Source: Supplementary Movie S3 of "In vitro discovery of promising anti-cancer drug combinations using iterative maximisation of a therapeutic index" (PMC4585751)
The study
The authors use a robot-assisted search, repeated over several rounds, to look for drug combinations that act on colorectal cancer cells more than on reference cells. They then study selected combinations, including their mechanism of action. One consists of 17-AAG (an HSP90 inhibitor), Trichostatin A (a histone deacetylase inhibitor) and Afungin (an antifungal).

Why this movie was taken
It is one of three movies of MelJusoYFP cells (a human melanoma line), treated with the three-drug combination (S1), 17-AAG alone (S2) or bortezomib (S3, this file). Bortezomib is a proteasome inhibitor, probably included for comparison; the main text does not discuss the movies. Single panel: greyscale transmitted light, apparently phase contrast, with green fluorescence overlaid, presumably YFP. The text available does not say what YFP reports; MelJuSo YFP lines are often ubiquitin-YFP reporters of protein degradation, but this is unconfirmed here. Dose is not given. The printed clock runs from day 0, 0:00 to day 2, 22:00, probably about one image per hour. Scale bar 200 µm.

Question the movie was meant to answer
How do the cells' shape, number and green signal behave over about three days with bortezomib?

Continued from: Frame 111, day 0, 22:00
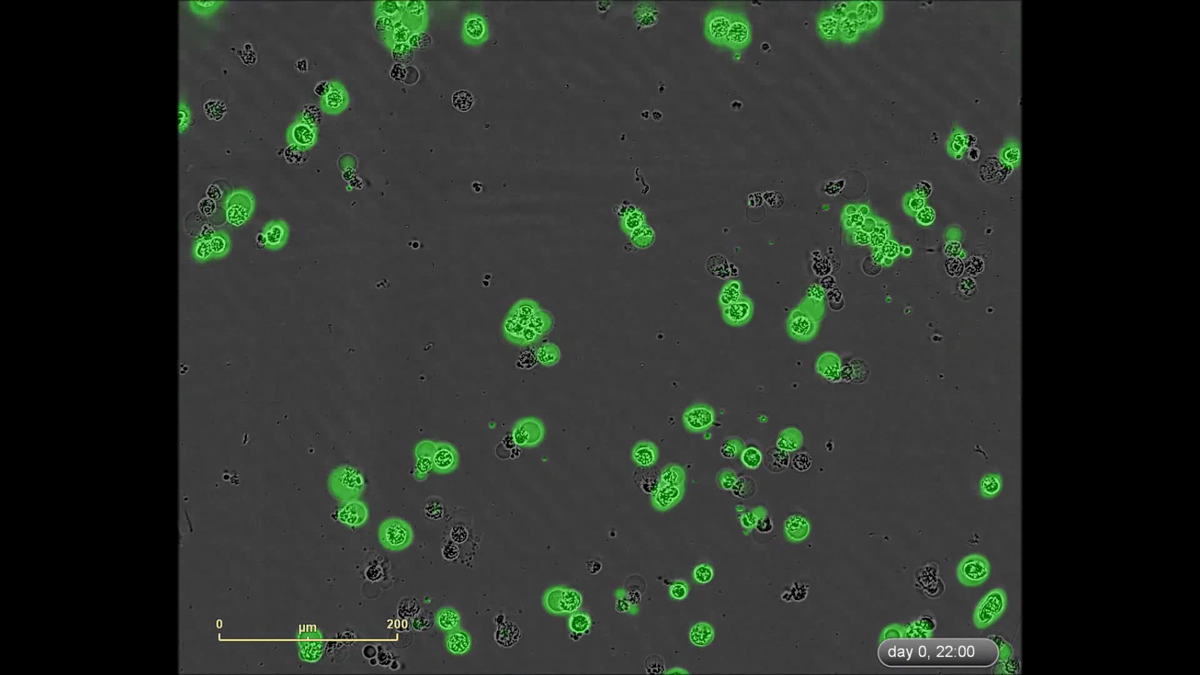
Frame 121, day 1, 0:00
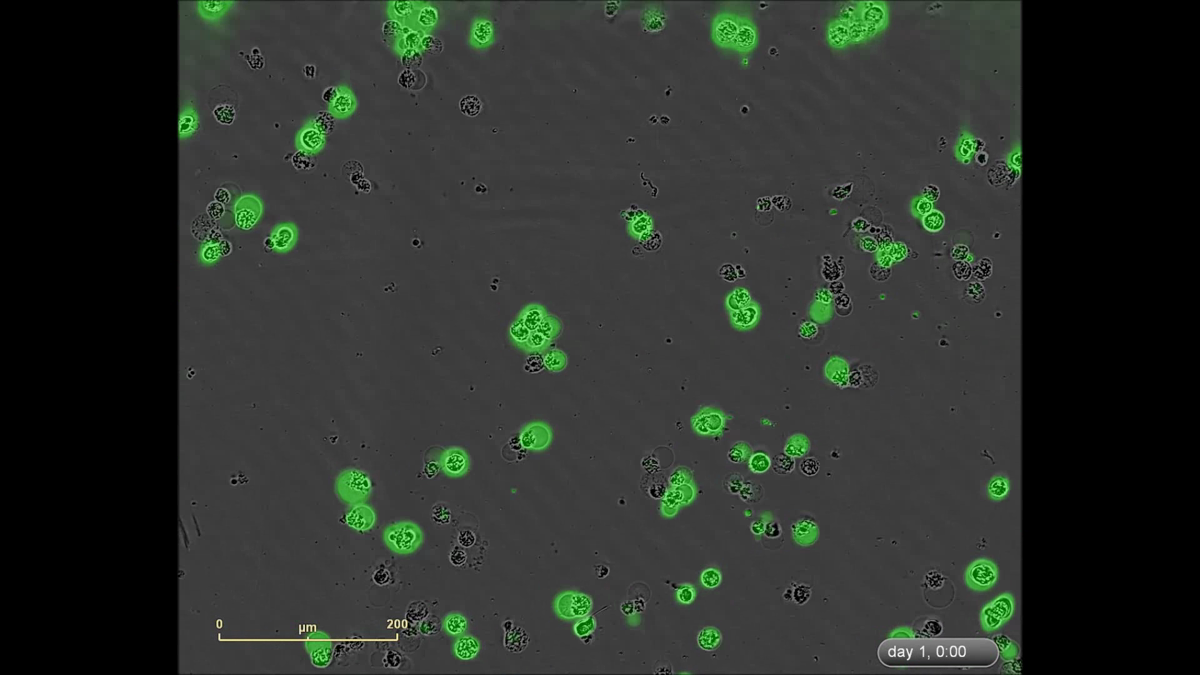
The melanoma cells continue to fail one by one, even inside tight groups. The cluster at upper right has lost YFP from most of its members, leaving granular remnants and a pale ghost while two or three touching cells stay bright, so each membrane probably gives way on its own schedule rather than death spreading through the group.

A round labelled cell below centre had no balloon at twenty-two hours; it is now a dark granular body beside an empty balloon. It must have swollen and leaked between samples, which supports a missed balloon in the two earlier cells that seemed to skip this step. Other cells keep YFP-filled balloons across both time points, so the swollen stage varies from under two hours to more than two. An unlabelled mass at lower right also has a large balloon, so ballooning needs no visible reporter.

The late-rounding ovals at lower right remain bright, but one is now lobed, probably blebbing. No surviving cell respreads.

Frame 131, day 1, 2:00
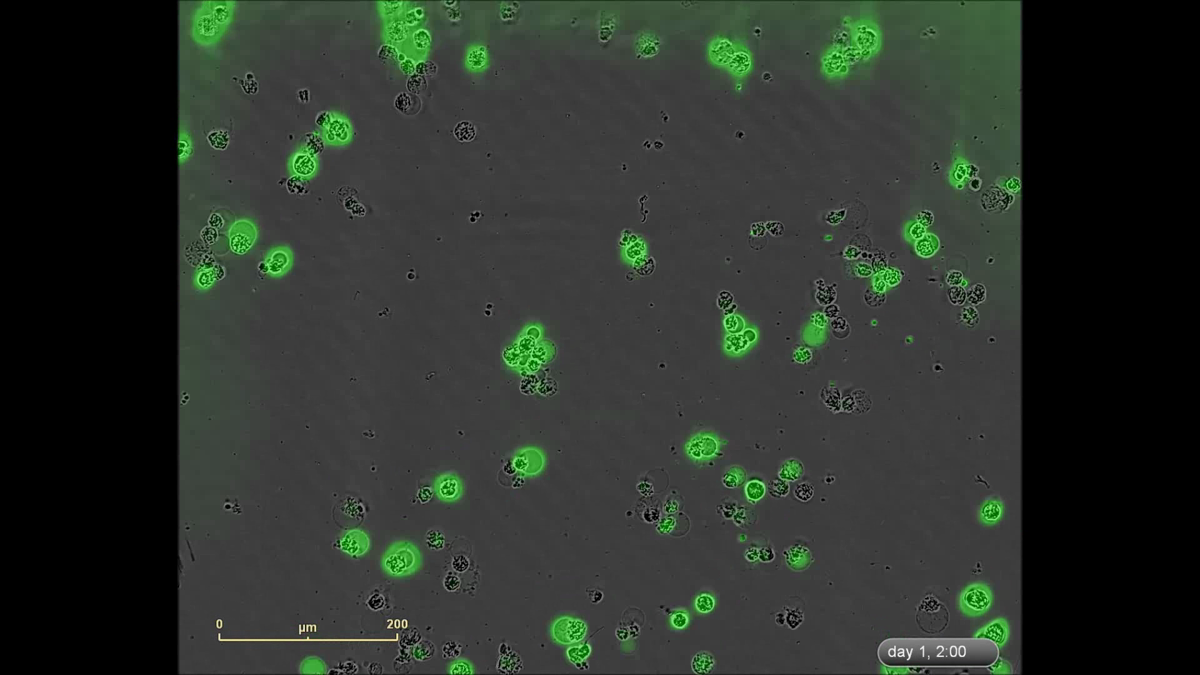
The melanoma cells keep passing one at a time from ballooning to loss of contents. One of the balloon-bearing lower-left pair is now a granular body beside a pale, empty balloon, while its partner still holds YFP. The YFP-filled ballooned cell right of centre has gone dark, as has the rounded cell touching the central cluster.

The group below centre shows the order within a cell more clearly: its smooth balloon has emptied but keeps its outline, while adjacent granular bodies retain some YFP. Soluble reporter probably escapes through a leaky membrane first, leaving a fraction trapped or aggregated in condensed cytoplasm. Bodies belonging to neighbours that are still intact could explain this too.

Several other balloons keep their YFP throughout, and the central cluster and its right-hand neighbour bulge out new smooth lobes, so swelling continues to feed the leaky pool. A diffuse haze, faint at the top-right corner at zero hours, is now clear along the upper and side edges. It was absent before leakage became common and neither companion movie shows it, so YFP escaping into the medium could contribute; its confinement to the edges also points to uneven background correction, and release is not demonstrated. No cell reattaches.

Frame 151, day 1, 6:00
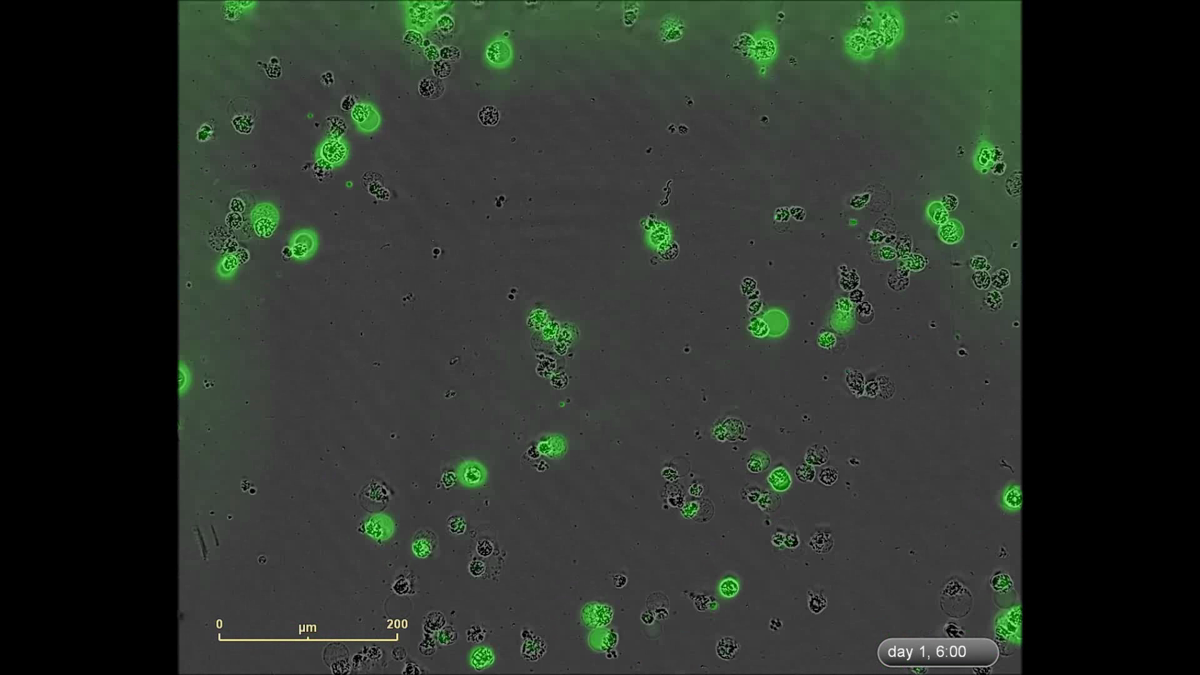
The melanoma cells continue from swelling to leakage, and the late-rounding cells now follow. One lower-right oval becomes a dim granular body beside an empty balloon between four and six hours, so its delay did not protect it. Right of centre, the three-lobed group pushes out one large YFP-filled balloon within two hours and holds it for at least two more. Water entry through failing ion control probably drives this, before the membrane passes protein.

The central cluster loses much of its YFP by four hours. A small balloon there then fades, while granular bodies stay moderately labelled, supporting trapped or aggregated reporter. Below it, a balloon shrinks as it dims, so balloons do not always empty with their outline intact.

One small round cell near the bottom instead crumbles into mostly dark fragments, with no balloon at the sampled times. Another, right of the lower-central group, lobes and then rounds again still bright, suggesting active actomyosin contraction in a sealed cell.

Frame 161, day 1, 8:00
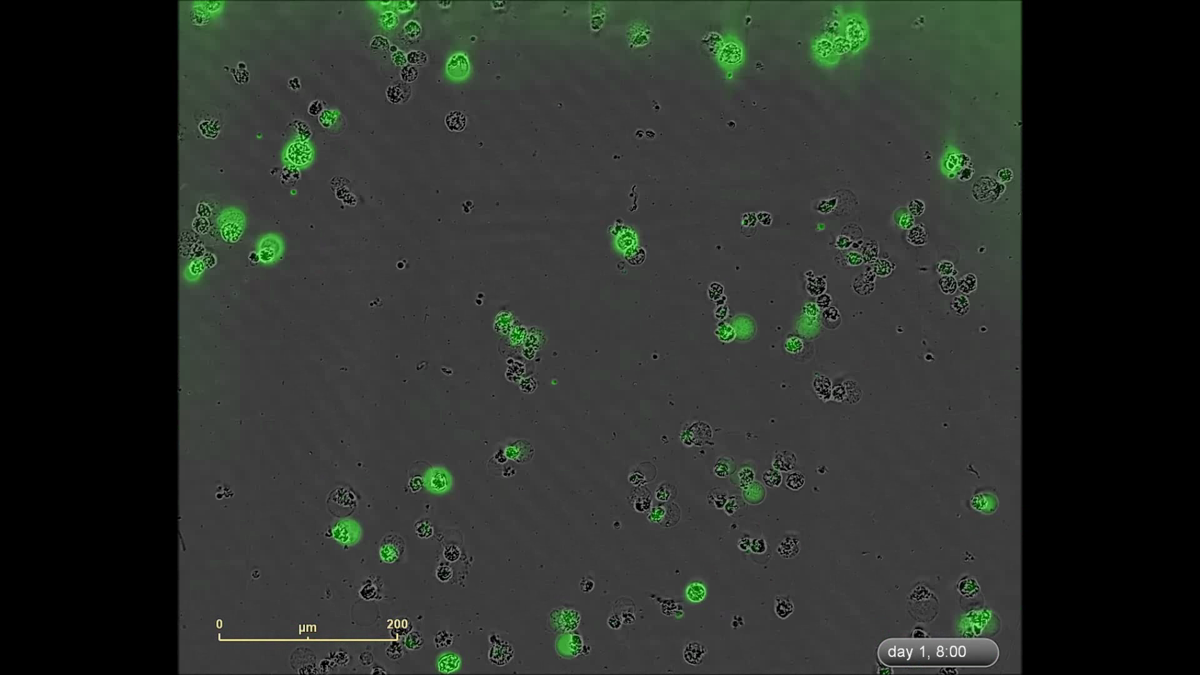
The melanoma cells still holding YFP continue to leak one at a time, and partial losses suggest that not every membrane empties abruptly. The ballooned cell at upper left keeps a moderately labelled granular body beside a now empty balloon, and the one left of lower centre does the same. Fluid cytoplasm probably escapes before reporter trapped in condensed material. The large balloon right of centre is smaller and dimmer but still evenly labelled, fitting slow leakage from a shrinking compartment, though a tilt or focus change could contribute.

The cell right of the lower-central group that lobed and re-rounded now has a dimmer body and a faintly labelled balloon. Its earlier contraction therefore preceded swelling and leakage rather than recovery. In the touching pair toward the right margin, one member has gone almost dark and the other has dimmed.

Several round or ballooned cells stay bright beside these failures, so bleaching is not the main cause. None respreads.

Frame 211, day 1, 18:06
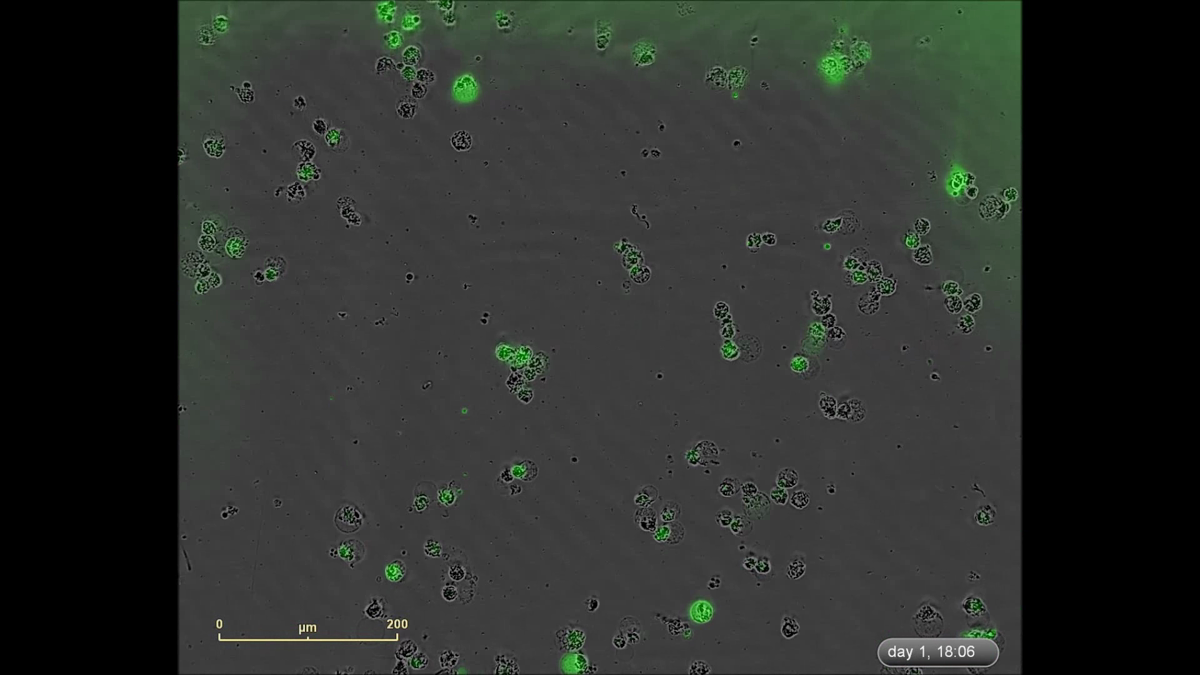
The melanoma cells are running out of intact membranes: most remaining YFP-filled cells empty between eight and fourteen hours, then failures slow because few cells are left to leak. The bright granular cell at upper left bulges several lobes by ten hours and has only empty balloons beside a labelled body by twelve. The two ballooned cells near the left margin hold their YFP longer, then empty by fourteen.

Leak rates differ. The balloon just right of centre goes dark within two hours, leaving a pale outline, whereas the one in the neighbouring chain to its right fades evenly over the whole interval, supporting slow leakage there. At lower left, one ballooned cell breaks into labelled pieces by twelve hours, probably rupturing.

Many granular bodies then keep modest YFP for hours, as expected if some reporter is trapped or aggregated, perhaps promoted by proteasome block. A few cells still hold bright YFP, including the round one near the bottom and the ballooned one at upper left, but none respreads.

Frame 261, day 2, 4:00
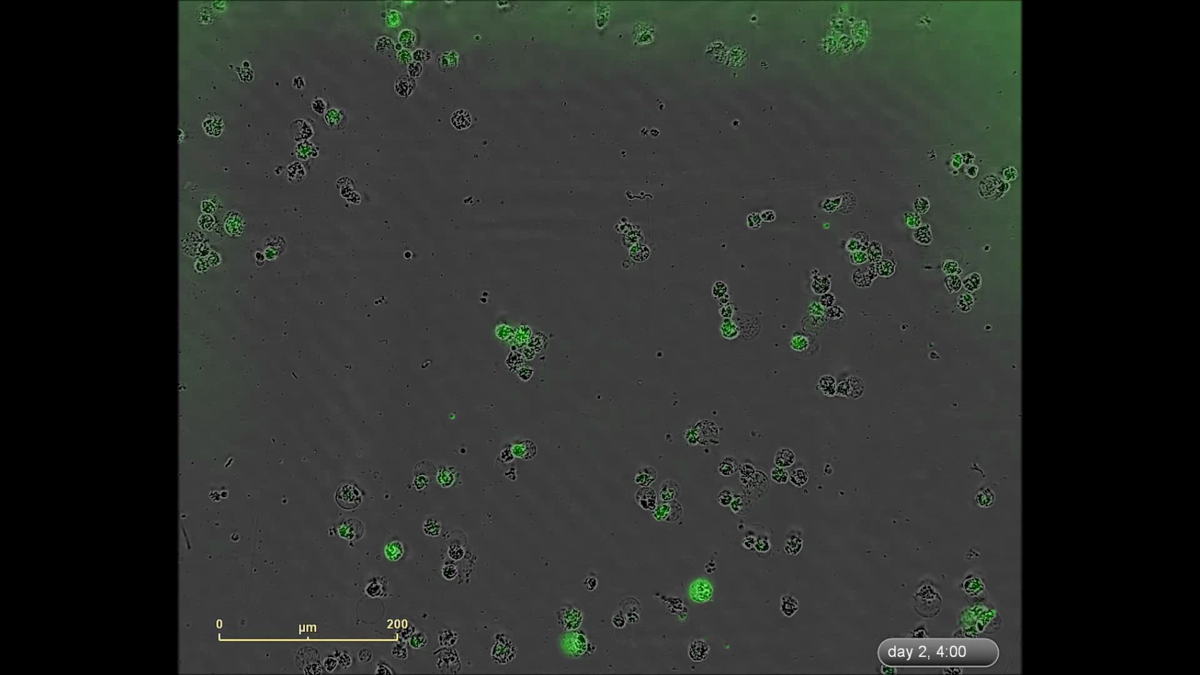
By now the melanoma cells are mostly corpses, and only the last few sealed ones are still failing, one after another. The bright cell in the upper-right cluster loses most of its YFP within about four hours. The ballooned cell at upper left follows between about twenty-two hours and two hours on day 2, and the bright cell near the right margin holds until two hours, then is a dim granular body by four. Each probably leaks when its own membrane fails, as earlier cells did.

Elsewhere little changes for ten hours. Granular bodies keep modest YFP and many empty balloons keep their outlines. Freely diffusing reporter should have escaped by now, so the remainder is probably trapped or aggregated, and its persistence also argues against strong bleaching. The corpses are not cleared, as expected without phagocytes.

The round cell near the bottom and the bright one to its left still hold strong YFP, so their membranes are probably still largely sealed, but neither respreads.

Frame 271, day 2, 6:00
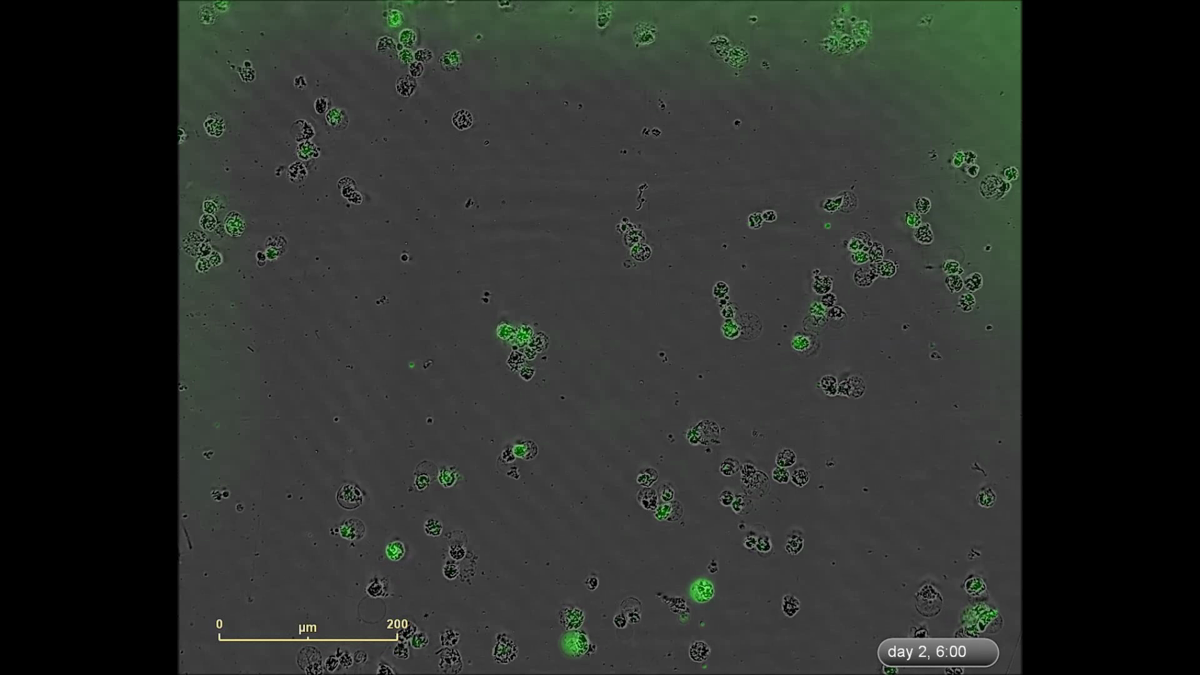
The melanoma population is essentially static over these two hours: no cell visibly rounds up, balloons or empties, and none respreads. Few sealed cells are left to fail, so the pause reflects a depleted pool, not recovery. The granular corpses keep their modest YFP and the empty balloons keep their outlines, which again fits trapped or aggregated reporter inside membranes that leak without disintegrating.

The round cell near the bottom and its bright neighbour to the left still hold strong YFP, so both probably remain largely sealed. Retained YFP shows only that protein has not escaped; it does not show that these cells are metabolically alive or still have working proteasomes.

Small free fragments shift or turn, including a labelled speck left of centre, while the corpses stay put. The remains are probably still stuck to the plastic or simply too heavy to drift, so this movement is passive, not cell motility.

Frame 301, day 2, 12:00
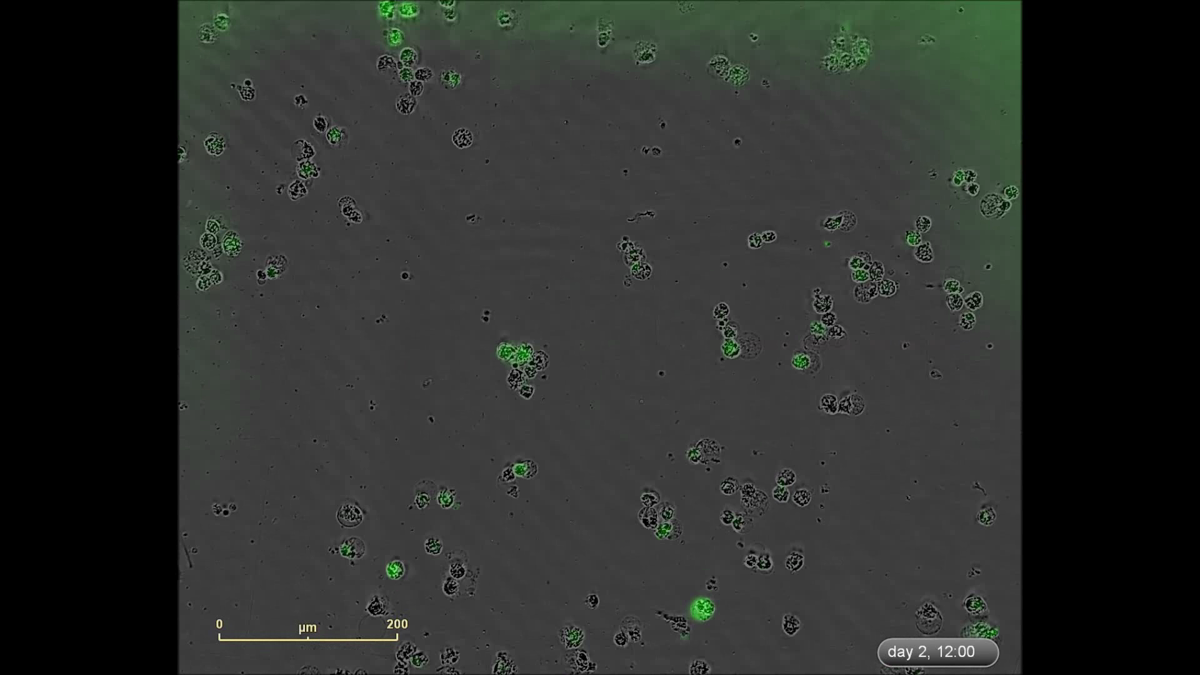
One of the few still strongly YFP-filled melanoma cells now fails: the bright cell left of the round one near the bottom still holds its label at eight hours, then by ten is a dark granular body beside an empty outline, and stays so. Its YFP filled a balloon that it had carried since about four hours on day 1, so a swollen cell can stay sealed for about 28 hours. Its retention marked a delayed membrane failure, not survival. The final loss takes at most about two hours, so permeabilisation was probably abrupt after this long swollen phase.

Its round neighbour remains bright across all six hours, so a fading lamp or changed display cannot explain the loss, and that cell's membrane probably still holds protein in. The bright cells at the top edge enter view only because the field shifted; they are not newly accumulating reporter.

Elsewhere the corpses barely change. Modest YFP persists in granular bodies, still fitting trapped or aggregated protein, and no cell respreads or divides.

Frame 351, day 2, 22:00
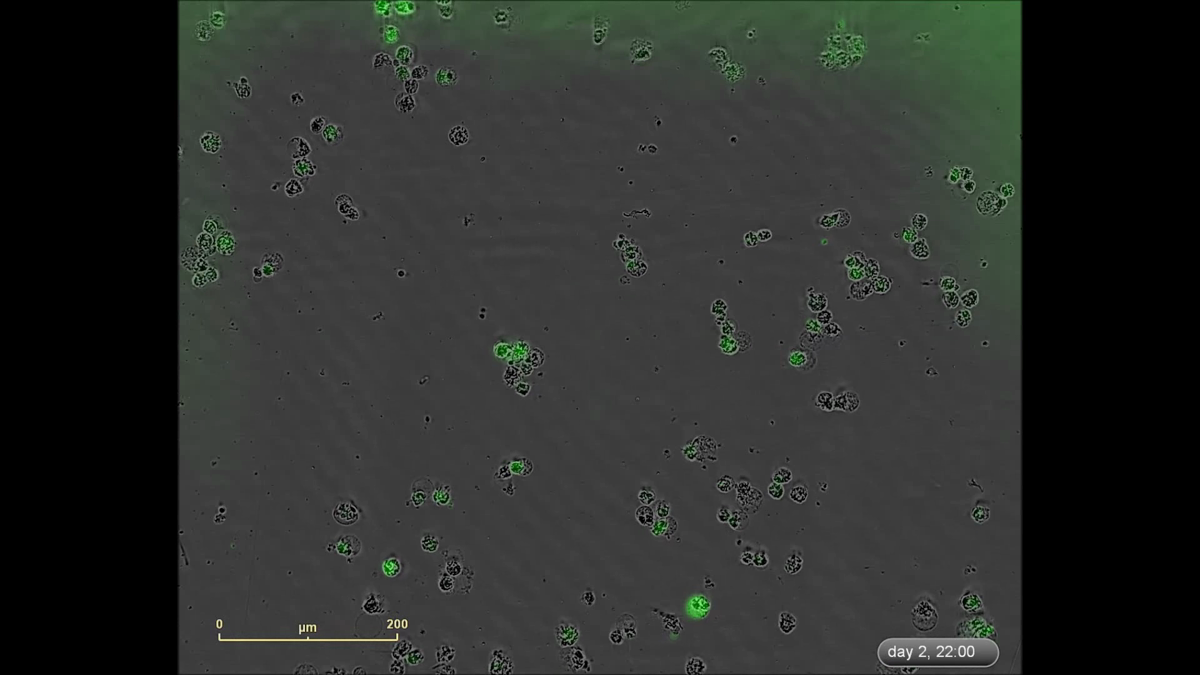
The melanoma population has reached its endpoint: over ten hours no cell divides, respreads or gains YFP, and the corpses stay in place. The one clear change is in a cell right of centre, whose large empty balloon contracts to a small granular remnant while the attached body keeps its YFP. This leaky membrane probably collapses or breaks down passively once nothing holds it inflated.

The round cell near the bottom stays bright to the end, so its protein is still held in, but that shows neither viability nor drug resistance. The central cluster, a lower-left granular cell and the top edge also keep fairly strong YFP, some of it probably trapped or aggregated. The granular bodies measured lose at most about a fifth of their YFP in this time, and unlabelled corpses nearby are still dark, so simple autofluorescence of dead cells is an unlikely source.

Overall, the sequence of early YFP rise, rounding, ballooning and leakage fits proteasome block followed by apoptosis with secondary necrosis. Without an untreated control, reporter identity or a caspase marker, that mechanism remains inferred.

